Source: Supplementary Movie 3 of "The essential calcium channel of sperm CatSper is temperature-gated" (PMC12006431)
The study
The authors make patch-clamp recordings from mouse sperm taken from the cauda epididymis to ask how temperature, pH, spermine and capacitation (the final maturation sperm undergo before fertilization) affect CatSper. They also film sperm motility before and after timed capacitation in vitro.

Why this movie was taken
It is one of three motility movies (non-capacitated, 45 min and 90 min of capacitation) and is the 90-minute one. The sperm are wild type (CatSper1+/+), from a 3-month-old C57BL/6NJ male, incubated in capacitation medium (HTF) at 37 °C and 5% CO2, then plated on a glass coverslip in high-saline solution. Single panel, transmitted light on a DIC microscope with a high-speed camera; no fluorescent marker. Recorded at 500 frames per second and slowed to play back at 100, so about 2 ms per frame if every recorded frame was kept. 121 frames; no clock or scale bar is given.

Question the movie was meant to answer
How do the flagellum, including its midpiece (neck region) and principal piece, and the whole cell move after 90 minutes of capacitation?

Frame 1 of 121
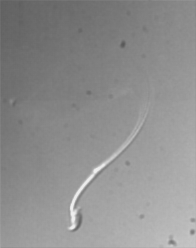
The cell is a mouse sperm: a hooked head carrying the DNA, a midpiece whose mitochondria wrap the axoneme, and a long, tapering principal piece. Dynein motors slide the axoneme's microtubule doublets, and switching activity between its two sides sends bends toward the tip. CatSper sits in the principal-piece membrane. In other work, intracellular alkalinization promotes its opening (PMC8505895), and the calcium entering makes bends deeper and more asymmetric, the hyperactivated beat needed to penetrate the egg's coat. The movie asks how each flagellar region bends after 90 minutes of capacitation; it reports motion, not channel current or calcium.

At this instant the near part of the flagellum holds a shallow S: the midpiece curves just behind the head, away from the hook's opening, and the principal piece curves the opposite way. Two opposing bends fit an axoneme active on different sides along its length. The swelling about two head-lengths back is probably a retained cytoplasmic droplet near the annulus, where midpiece meets principal piece, and so a useful landmark. Farther out the tail dims and seems to part into fine lines, and a faint streak turns back toward the hook-facing side, so the principal-piece bend is probably deeper than its bright part shows. One posture cannot show whether the cell is hyperactivated, or whether its head is stuck to the glass.

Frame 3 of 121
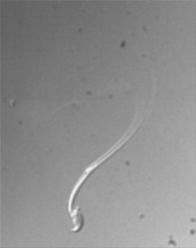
The sperm is deepening its midpiece bend, as dynein-driven sliding in this stiff, mitochondria-wrapped region probably builds up faster on one side of the axoneme. Within about 4 ms, the midpiece and droplet sweep toward the hook-facing side and the angle to the head sharpens. The bend is concave away from the hook's opening, so it is growing in the anti-hook direction.

The head turns too, its tip swinging the opposite way from the midpiece, as expected when fluid drag on the head balances the flagellum's push. A head fixed rigidly to the glass could not rotate like this, though a looser tether remains possible.

The principal piece keeps its opposing bend, and the faint distal streak still curves back beyond it, so a deep older bend probably lies ahead of the new one. The near principal piece now begins to show a second fine line beside the main trace. This fraction of a stroke cannot yet establish asymmetry or hyperactivation.

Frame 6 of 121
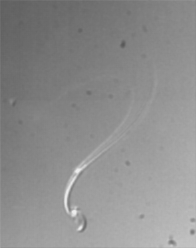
The sperm is still building its anti-hook midpiece bend, and the head now turns with the base of the flagellum almost as one piece. Over about 6 ms the droplet keeps sweeping toward the hook-facing side by roughly 10° about the neck, while the head and the midpiece base both turn about 20° in the same rotational sense. The start of the principal piece turns less, so the bend grows along the midpiece, probably because dyneins on one side are still winning.

The near-stationary neck could be a loose attachment to the glass or simply the natural pivot. The head also looks narrower, perhaps from rolling or tilting.

Beyond the droplet, the principal piece appears as two diverging traces, already about a third of a head-length apart. The head, midpiece and droplet stay single, and neither trace moves nearly that far between frames, so one tail blended at two positions is unlikely. Fibres splaying from the flagellum, or a second filament attached near the droplet, fit better. No reversal of the midpiece bend has appeared yet, so asymmetry remains untested.

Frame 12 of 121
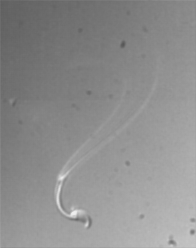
The sperm drives its anti-hook midpiece bend into a deep C, still without reversal, so dyneins on one side of the axoneme are probably continuing to dominate. Over about 12 ms the droplet swings roughly 30° around the neck and the head roughly 35° in the same rotational sense. The strongest new curvature is in the proximal midpiece, whose base carries the head around with it. The head also broadens to show its hook in profile, probably by rolling or tilting, which makes the anti-hook direction clearer.

The principal piece keeps its opposing bend farther out, while the faint distal arc shifts away from the head and fades, consistent with bend propagation or a focus change. Its two traces part steadily from the droplet, to nearly one head-length, and each moves smoothly. That behaviour favours separate strands, probably fibres splayed from the principal piece, over a doubled image, though an attached second filament remains possible.

The neck barely advances, so bending here mainly turns the cell, with loose tethering still possible. Such depth fits hyperactivation, but the return stroke must test asymmetry.

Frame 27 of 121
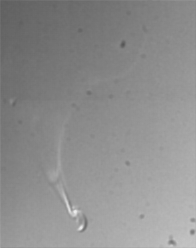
The sperm reaches its deepest anti-hook bend and begins the return stroke, as dyneins probably switch off on one side of the axoneme and engage on the other. The head turns about 20° more in the first 6 ms, then stays almost still for about 12 ms while the droplet creeps outward; the midpiece turns through roughly 70° from base to droplet. Then, within about 12 ms, the midpiece straightens, the droplet swings back and the head turns about 40-50° the opposite way, mostly in the last 4-6 ms. This build-up, hold and quick release is unequal in time, but the midpiece is only straight so far, so bend asymmetry is still untested.

The anti-hook curve has meanwhile moved past the droplet into the principal piece, with the opposing bend pushed farther out: sliding is propagating tipward as a travelling wave.

The neck moves only about a third of a head-length through this large swing, which strengthens the case for loose tethering. The second strand does not rejoin the first. Still rooted at the droplet, it bows outward to about two head-lengths from the main tail, then fades, leaving short wisps at the droplet. The main tail never occupies that position, so this is a separate strand: probably splayed fibres, or an attached filament.

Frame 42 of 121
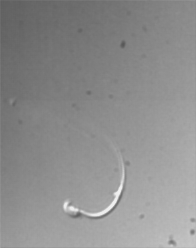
The sperm completes its reversal, driving the midpiece from straight into a deep pro-hook C, concave toward the hook's opening, as the opposing set of dyneins probably takes over. The fastest sweep comes in the first 16 ms, carrying the droplet across to the other side. The droplet then slows while the midpiece keeps bending, with curvature reaching the neck last and the head still turning, about 130-140° in all within 30 ms.

This bend continues past the droplet into the principal piece, replacing the earlier S with one long curve. In other work, epididymal mouse sperm capacitated in vitro show both pro-hook and anti-hook hyperactivation, the former reproduced by drugs that activate CatSper (PMC4440731). Here the midpiece turns through about 65°, close to the 70° of the anti-hook bend, so a strongly one-sided midpiece beat is not shown.

The neck shifts about half a head-length while the head's rear stays nearer one place, making a tether within the head likely, with the head free to pivot. The midpiece and droplet sharpen as they cross, suggesting the stroke is not confined to one plane. The loose strands trail behind the fast stroke, then close toward the main tail near the droplet.

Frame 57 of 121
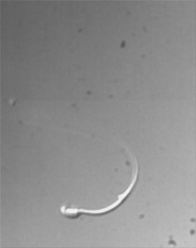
The sperm holds its pro-hook bend and then begins to release it, probably because the dyneins sustaining that bend disengage before the opposing set takes over. For about 20 ms the midpiece, droplet and head barely move. In the last 6-8 ms the midpiece then unbends from the neck outward. The head turns about 20-25°, while the droplet moves away from a still-stationary neck as the midpiece between them flattens, with almost no rotation.

The pro-hook curve is not lost but shifts past the droplet into the principal piece, which now bends more tightly and carries the faint distal tail back above the head, another tipward-travelling wave.

The head is still for longer than in the anti-hook bend, about 20 ms against 12 ms. The two bends are thus similarly deep in the midpiece but not equally sustained, a modest asymmetry in time. The two releases are roughly 60 ms apart, suggesting a slow beat near 8 Hz if the halves are similar. Slow, deep bending fits hyperactivation, though tethering could also affect it. The head narrows as it turns, probably by rolling again.

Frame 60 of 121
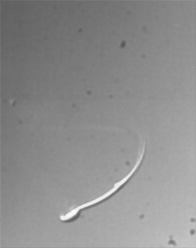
The sperm continues its quick release of the pro-hook bend, the midpiece straightening from the neck outward as the dyneins that held it probably disengage. In about 6 ms the head turns steadily by some 30°, and the droplet has reversed its earlier outward swing to follow in the same rotational sense by about 10-15°. Because the head turns further, the base of the flagellum unbends while the near part of the cell also rotates around a neck that barely moves, consistent with a pivoting tether.

The proximal midpiece is now almost straight, and the head meets it at a slight anti-hook angle. This could be the opposing dyneins starting the next bend, but the off-centre neck attachment or head roll could also produce it.

The pro-hook curve persists from the droplet into the principal piece, with its tightest part farther toward the tip. Sliding is therefore still propagating outward while the base resets, as in the previous release.

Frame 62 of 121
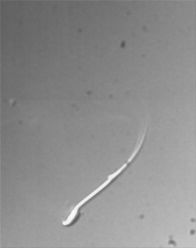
The sperm finishes straightening its midpiece, as dyneins that held the pro-hook bend have probably let go and stored elastic strain, or the opposing dyneins, pulls the axoneme back. In about 4 ms the head turns a further 20-25° and the droplet follows by about 10°, again around a nearly stationary neck, and the remaining pro-hook curve between them disappears.

The head and proximal midpiece turn almost together, keeping a slight anti-hook angle of roughly 10-15°. That angle may therefore owe more to the off-centre, stiff neck joint than I allowed, although a faint curve just behind the neck could be the next anti-hook bend starting.

The pro-hook curve now lies mainly in the principal piece, and the faint distal arc moves farther from the droplet, as continued tipward propagation predicts. The apparent break beyond the droplet is where the flagellum crosses a stationary dark particle, not a fracture.

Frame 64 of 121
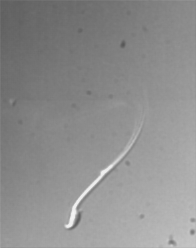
The sperm begins its next anti-hook bend at the base of the flagellum, as the opposing set of dyneins probably takes over sliding in the proximal midpiece. Over about 4 ms the head turns a further 15-20° and the droplet follows by about 10° in the same sense. The midpiece just behind the neck, nearly straight before, now curves visibly, concave away from the hook. This supports the bend start I suspected last time: strain release alone would straighten the midpiece, not bend it past straight.

The pro-hook curve remains in the principal piece, and the faint distal arc shifts farther from the head, so the old wave is still travelling out as the new one starts. This S resembles the opening posture about 126 ms earlier, supporting a beat near 8 Hz.

The neck shifts slightly opposite to the head tip, so the pivot, and any tether, may lie within the head rather than at the neck.

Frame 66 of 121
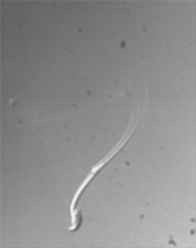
The sperm spreads its new anti-hook bend along the midpiece, as the newly engaged dyneins probably recruit sliding farther from the neck. In about 4 ms the curvature, confined before to just behind the neck, deepens and extends most of the way to the droplet. The head turns a further 15-20° and the droplet follows by about 10° in the same sense, so the base is still bending faster than the midpiece swings.

The pro-hook curve shifts tipward in the principal piece and the faint distal arc moves farther from the head, so two opposite waves are travelling along one flagellum.

The neck again moves opposite to the head tip, strengthening the case for a pivot within the head rather than at the neck. The head's rear edge now stands out beside the midpiece joint, probably from slight rolling. The principal piece begins to part into two or more fine lines again, at the same phase as one beat earlier. The strands therefore seem to open each time the midpiece bends anti-hook, as expected if loosened fibres respond differently to that bend.

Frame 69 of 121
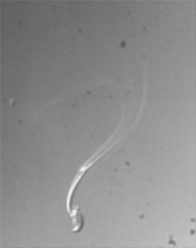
The sperm carries its anti-hook bend farther along the midpiece, and sliding near the neck probably begins to slow while the region toward the droplet catches up. Over about 6 ms the head turns only another 15-20°, slower than before. The droplet now swings nearly as far, about 15° toward the hook-facing side. The midpiece keeps deepening into a C, though no longer mainly at its base.

The old pro-hook curve continues toward the tip, with its faint distal arc still moving away from the head. The principal piece therefore lags the droplet, as expected when bends travel outward against fluid drag.

The head shows more of its flat face, with its rear corner projecting, repeating the broadening seen at this phase one beat earlier. This suggests a roll tied to the beat. The neck edges sideways against the head tip, again fitting a pivot within the head. A faint second edge now accompanies the distal midpiece as well, continuous with the parting lines beyond the droplet. The separation probably starts just on the head side of the droplet, which would place loosened fibres within the end of the midpiece.

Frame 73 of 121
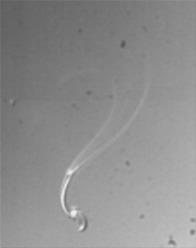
The sperm is still deepening its anti-hook C, with dyneins on one side of the axoneme probably still dominant as elastic resistance and drag build. Over about 8 ms the head turns some 20° and the droplet about 15° in the same sense, slightly slower than before, and no reversal has begun. The midpiece hooks more tightly into the neck.

The head's rear end stays almost fixed while the neck and head tip move to opposite sides of it, so any tether is probably there, as I suspected.

The pro-hook curve and faint distal arc keep moving away from the head, as the older wave travels out.

The two principal-piece traces separate steadily beyond a single droplet, by far more than either moves between frames. They are therefore distinct strands, probably fibres splayed from the flagellum or an attached second filament, so principal-piece curvature depends on which trace is followed.

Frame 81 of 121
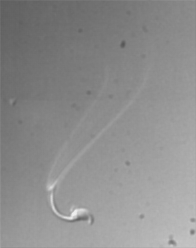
The sperm drives its anti-hook bend further into a deep C without reversing, so dyneins on one side of the axoneme probably still dominate. Over about 16 ms the head turns some 45-50°, mostly in the first half, then slows. The droplet keeps sweeping steadily toward the hook-facing side, by about 35° around the neck. Bending at the base is therefore saturating while the outer midpiece still moves, as in the approach to the previous anti-hook hold. The midpiece turns through about 70°, as in the first cycle.

The head also rolls or tilts to show its hook in profile, the same change seen at this phase a beat ago. Its rear corner barely moves while the neck swings beneath it, supporting a tether there.

The principal piece straightens beyond the droplet as the old pro-hook curve moves tipward, and the distal arc fades from view. Its two main traces sweep together, now about one head-length apart and still diverging, with a fainter third between them at times. More than two strands favours splayed fibres over one attached filament, though only ultrastructure could prove it.

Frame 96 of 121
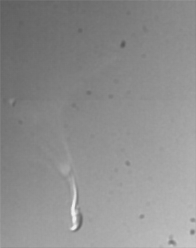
The sperm ends its anti-hook bend and snaps into the return stroke, as the dyneins holding that bend probably disengage and the opposing set takes over. For about 10 ms the head scarcely turns while the droplet still creeps outward. The midpiece then straightens within another 10-12 ms, and the head swings about 85-90° in all, narrowing as it rolls.

The midpiece has just passed straight: its outer part now curves toward the hook while a slight opposite curve lingers at the neck, so this is active reversal, not recoil alone. The old anti-hook curve travels on into the principal piece.

The midpiece straightened in this direction about 130 ms ago, giving a full beat near 8 Hz rather than an estimate from half of one. The droplet again returns along a path farther from the head than the one it took out, and did the reverse on the pro-hook side, so it traces a narrow figure-eight. The head's rear again serves as the pivot, supporting a tether there.

The outer strand bows away to about two head-lengths from the main tail before fading, and several wisps now fan from the blurred droplet. This repeats the first cycle, so splayed fibres are more likely than a focus artefact.

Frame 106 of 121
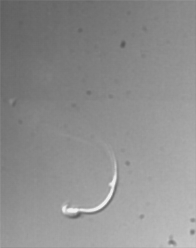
The sperm builds its second pro-hook bend, with the opposing dyneins now probably dominating sliding through most of the midpiece. Over about 20 ms the head turns 80-90°, about half of it in the first 10 ms, while the droplet sweeps across to the other side and slows. The bend appears first in the outer midpiece and deepens back toward the head. The slight anti-hook curve at the neck disappears last, leaving the base nearly straight. The anti-hook bend, by contrast, began at the neck, so the two bends may start differently, though the head tether could contribute.

Midpiece and principal piece again form one deep C, while the old anti-hook arc fades from view distally. Repeating this shape shows a regular, large-amplitude beat, which fits hyperactivation. The midpiece bends deeply both ways, but the whole flagellum forms a C only on the pro-hook side and an S on the other.

As motion slows, the droplet sharpens and the fanned strands close against the main tail near it, while two faint lines still part farther out. The strands therefore seem to be gathered by the pro-hook bend and opened by the anti-hook one, rather than created by blur.

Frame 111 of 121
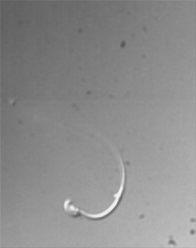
The sperm finishes its second pro-hook bend and comes almost to rest, probably because the dyneins driving this side are now balanced by elastic resistance in the bent midpiece. In about the first 6 ms the head turns roughly 30° and the droplet follows by about 15° in the same sense; over the last 4 ms both scarcely move.

The bend now reaches the neck, curving the base that was nearly straight before. The first pro-hook bend also reached the neck last, so this outer-to-basal build-up is a repeated feature here, though the tether could still shape it. The head broadens again and its hook faces the inside of the C, confirming the bend's direction and fitting a roll repeated with each beat.

Beyond the droplet, the principal piece shifts outward and its curve opens more broadly, so the tail is still moving as the base stalls. The pause resembles the start of the previous pro-hook hold, but is too short to compare durations.

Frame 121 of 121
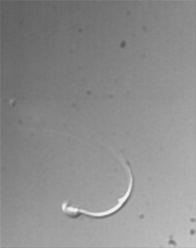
The sperm holds its second pro-hook bend and then starts to release it, probably as the dyneins sustaining it disengage from the base outward. Midpiece and head barely move for about 10 ms. Over the next 10 ms, the midpiece flattens from the neck, from about 70° of turn to about 45°, the head turns roughly 15° and narrows, and the droplet edges outward by about 5° in the opposite sense.

The pro-hook curve tightens beyond the droplet while the faint distal tail sweeps back toward the head, so the wave is moving into the principal piece as the base relaxes. With the preceding pause, the hold lasts roughly 15 ms, somewhat shorter than the 20 ms of the first, and it gives way more gradually. This release follows that one by about 130 ms, again near 8 Hz if frames are 2 ms apart.

Across the movie, this sperm makes slow, deep bends both ways while pivoting with little progress, probably tethered at its head. This fits hyperactivation, but linking it to capacitation or CatSper needs the companion movies and recordings.

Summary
Dyneins along this sperm's axoneme slide microtubule doublets, and alternating activity between the two sides probably bends the flagellum first one way, then the other. Taking 2 ms per frame, the midpiece deepened an anti-hook bend over the first 30 ms, held it briefly, and straightened abruptly near 42–50 ms. It then formed a deep pro-hook C by about 82 ms, held that for about 20 ms, and was straight again by 122 ms. The cycle repeated: a new anti-hook bend began at the neck near 126 ms, formed a deep C by 160 ms, and reversed near 182–190 ms; a second pro-hook C was complete by about 220 ms and was relaxing at 240 ms. Bends left the midpiece, passed the droplet and travelled down the principal piece, so opposite curves often coexisted. The beat was near 8 Hz, slower than in the companion movies filmed the same way (about 13 Hz non-capacitated, 16 Hz at 45 minutes). The head swung widely but the cell made little progress, probably because the rear of its head was tethered. In each anti-hook bend the principal piece opened into separate strands from the droplet, probably splayed fibres. CatSper activity and calcium were not measured.

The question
After 90 minutes, the midpiece bends deeply both ways, through about 70° each, unlike the gently curved midpiece of the non-capacitated cell. The asymmetry lies elsewhere: the pro-hook half-beat lasted about 72 ms against 60 ms for the one complete anti-hook half, and the whole flagellum forms one long C on the pro-hook side (frames 42 and 121) but an S with the principal piece during anti-hook bends (frames 1 and 64). The principal piece carries bends tipward. The whole cell rocks about the rear of its head, and the droplet traces a narrow figure-eight, consistent with the authors' description of infinity-shaped movements. Frames 81 and 121 show near-opposite extremes, while 27 and 96 show rapid reversal. The answer is clear for the midpiece but partial for the principal piece, which frays and fades, and for free swimming, because of the probable tether. Slow, deep bending fits hyperactivation. One cell cannot show that capacitation or CatSper caused it.

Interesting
The two bends may start differently: the second anti-hook bend began at the neck, whereas both pro-hook bends reached the neck last. This could reflect different dynein recruitment on each side, or the tether. In other work, epididymal mouse sperm capacitated in vitro switch between pro-hook and anti-hook hyperactivation, thought to use different calcium sources (PMC4440731); here both deep bends occur within each beat. Confidence is moderate for the pattern, low for the cause. Curvature maps from many free and tethered sperm, with calcium imaging, would test it.

The head narrows and broadens at repeated beat phases, suggesting a roll coupled to bending out of plane. In other work, mouse sperm that do not complete a roll still attempt one each beat (PMC4354980). Confidence is moderate, as tilt could look similar and only about two cycles are seen. High-speed three-dimensional imaging would separate these.

The principal piece splits into strands that part beyond the droplet (frame 81), bow up to about two head-lengths from the main tail, and close near the droplet during the pro-hook bend (frame 121). This recurs in both cycles, the strands reach places the main tail never occupies, and the beating tails in the companion movies stay single, so blended exposures are unlikely. Confidence is high that the strands are separate, moderate that they are fibres splayed from this flagellum rather than an attached filament. If the principal piece is damaged, its membrane and CatSper may be too, and the slow beat may partly reflect injury rather than capacitation. Electron microscopy and viability staining of the same cell would test this.

